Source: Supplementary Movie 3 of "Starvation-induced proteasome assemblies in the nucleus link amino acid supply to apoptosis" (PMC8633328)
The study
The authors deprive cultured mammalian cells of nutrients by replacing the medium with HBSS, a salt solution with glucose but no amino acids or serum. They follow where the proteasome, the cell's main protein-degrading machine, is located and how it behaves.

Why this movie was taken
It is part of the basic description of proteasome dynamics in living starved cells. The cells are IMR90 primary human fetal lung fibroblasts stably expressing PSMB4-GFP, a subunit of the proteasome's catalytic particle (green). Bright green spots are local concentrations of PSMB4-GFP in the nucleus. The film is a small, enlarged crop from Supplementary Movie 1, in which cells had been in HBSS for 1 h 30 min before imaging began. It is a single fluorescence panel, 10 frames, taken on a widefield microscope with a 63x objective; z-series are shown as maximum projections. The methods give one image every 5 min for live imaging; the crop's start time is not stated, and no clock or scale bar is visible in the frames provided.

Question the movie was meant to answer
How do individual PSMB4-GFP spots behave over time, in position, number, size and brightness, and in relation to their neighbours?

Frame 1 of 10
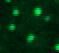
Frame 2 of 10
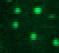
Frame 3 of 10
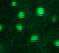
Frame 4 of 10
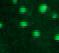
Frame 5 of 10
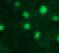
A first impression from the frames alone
The fusing pair converges steadily for several intervals before contact. Seen: by eye, the spacing of this pair is nearly unchanged from frame 1 to 2. It then shrinks in every interval to frame 6, ending at about half its starting value, while the line joining the two foci changes angle only slightly. The notes treat encounters as jostling with reversals, but this pair shows no reversal. The distance from the central focus to the bright focus stays nearly constant over the same frames, so uniform compression of the nucleus does not explain the convergence. Inference: a random walk can give a run like this, but persistent approach suggests directed transport, such as a chromatin flow, contraction of the region between the foci, or a mechanical link. It would mean fusion is set up over about 15 min rather than by chance collision.

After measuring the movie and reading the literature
Two proteasome spots close in before merging
In one starved cell, two bright proteasome spots drew steadily together for about 12 minutes before merging; random motion predicts roughly one run this steep among all the stretches examined, so this single pair gives no good evidence that spots are pulled together.

What decides the mechanism could not be run: 3D tracks, a chromatin label, and verified fusions in other cells. What follows is one pair in one nucleus, in 2D.

Spots of PSMB4-GFP are starvation-induced proteasome condensates, which the paper shows fusing. The first reader noticed one fusing pair closing steadily and suggested that it is being brought together.

The measurement is right. In Movie 3 the separation is flat from frame 1 to 2, then falls at each of four intervals, 21.6 to 10.0 px, and one focus is left at frame 7, while the central-to-bright distance barely changes. The crop is Movie 1 frames 31-40 at 3.04 min per frame. There the pair goes from 2.20 to 1.07 um in about 12 min. In the preceding 27 min it wandered with reversals. Affine fits to neighbours predict an almost unchanged separation, so drift and uniform strain do not explain it. Motion of one focus in depth remains possible.

The directed-motion inference is not supported. In the main nucleus, 220 of 3824 four-interval windows shrink monotonically (5.8%; random walk 5.3%) and 21 strongly so (0.55%; random walk 0.66%), and successive changes are weakly anticorrelated. In simulation, 84% of pairs that start this far apart and end this close are monotonic. Comparing 18 merger candidates with 279 windows of persisting pairs that also came close, monotonic closing (4 v 34) and large closing (2 v 9) do not differ clearly, p 0.26 and 0.14. With so few candidates, a modest effect would be missed.

Some measurements go the other way. This is the only 1 of 3824 windows with every step at least 1.7 px inward, although that cut was chosen after seeing the pair, and a random walk predicts 0.4-1.4 such windows. Of five persisting controls that started and ended about as far apart, none was monotonic. The combined criterion gives 2/18 v 4/279, p 0.045, uncorrected, and one of the two is this pair. The rear focus's excess movement is under two neighbour SD. A pair-specific pull is therefore unproven, not refuted.

Fig. 5e shows this fusion but does not measure the approach. It also marks the rear focus at frame 6 as already merged with the upper-left focus; photometry fits a topmost-plus-upper-left merger better. Either way three shrinking intervals remain.

For nucleoli, distinctive motion before coalescence was already reported with non-fusing controls (PMC6879204); engineered nuclear condensates fit Brownian coalescence (PMC12254321).

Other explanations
1. Pair-specific active transport, chromatin rearrangement or mechanical link (about 0.15). For: the four adverse measurements above; the rear focus moves 6-8 px more than neighbours predict, mostly towards its partner. Against: neighbour residual RMS is 3.3-4.6 px, so under 2 SD; no persistence across the nucleus; merger candidates other than this pair are not clearly different from controls. Untested: no chromatin label, no perturbation, one pair.

2. Local strain, compression or drift (about 0.03). Affine fits to 6-35 neighbours predict 18.2-18.9 px against 9.2 px seen; singular values 0.96-1.05. Flow finer than the neighbour spacing cannot be seen.

3. Projection, focus or tilt (about 0.07). Nucleus-wide tilt should foreshorten neighbours too, and does not. Depth motion of one focus is untestable in this 2D movie.

4. Earlier merger shifting the rear centroid. Fig. 5e marks the frame-6 rear focus as the product of fusion with the upper-left focus. Photometry fits this poorly: 603+777 = 1380 expected, 940 seen; upper-left 603 + topmost 268 = 871 against 809 for the focus above. If the published reading holds, frame 6 is a new object and only three shrinking intervals (to frame 5) remain.

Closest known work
Nearest: PMC6879204 (Nucleolar dynamics, eLife 2019; opened by passages). Human nucleoli about to fuse have correlated, slower motion with smaller radial fluctuations than non-fusing pairs and zig-zag toward each other over 40 min; active chromatin rearrangement is proposed. Same idea with controls; a different nuclear body. Left as new here: only one measured approach path for a proteasome condensate, without a demonstrated mechanism.
PMC8633328 (source; opened): same fusion in Fig. 5e, approach not analysed.
PMC12254321 (opened): engineered nuclear condensates coarsen as expected for Brownian coalescence; supports the ordinary explanation.
PMC11574006 (opened): deformation in confined migration promotes nucleolus and speckle fusion; here measured local strain is too small.
PMC8467775 (opened): hyperosmotic proteasome foci; passages read give no pre-fusion tracking.
PMC8613291 (abstract only): modelled chromatin slows nucleolar coalescence.

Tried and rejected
Drift and affine strain at four radii: do not produce the shortening. Splicing: rejected, ten consecutive Movie 1 frames. Saturation: maxima 208-244, unclipped in Movie 3. General persistence: lag-1 correlation negative. General pre-fusion approach signature: not shown, three of four contrasts p 0.14-0.26 (mono, net closing, rank test 0.21), the fourth p 0.045 with the tested pair included. First version of the window statistics mixed in a second nucleus (163 of 482 tracks); restricting to the main nucleus changes little. Movie 12: dissolving foci. Not possible with these data: 3D tracks, chromatin-label subtraction, verified mergers in other cells.

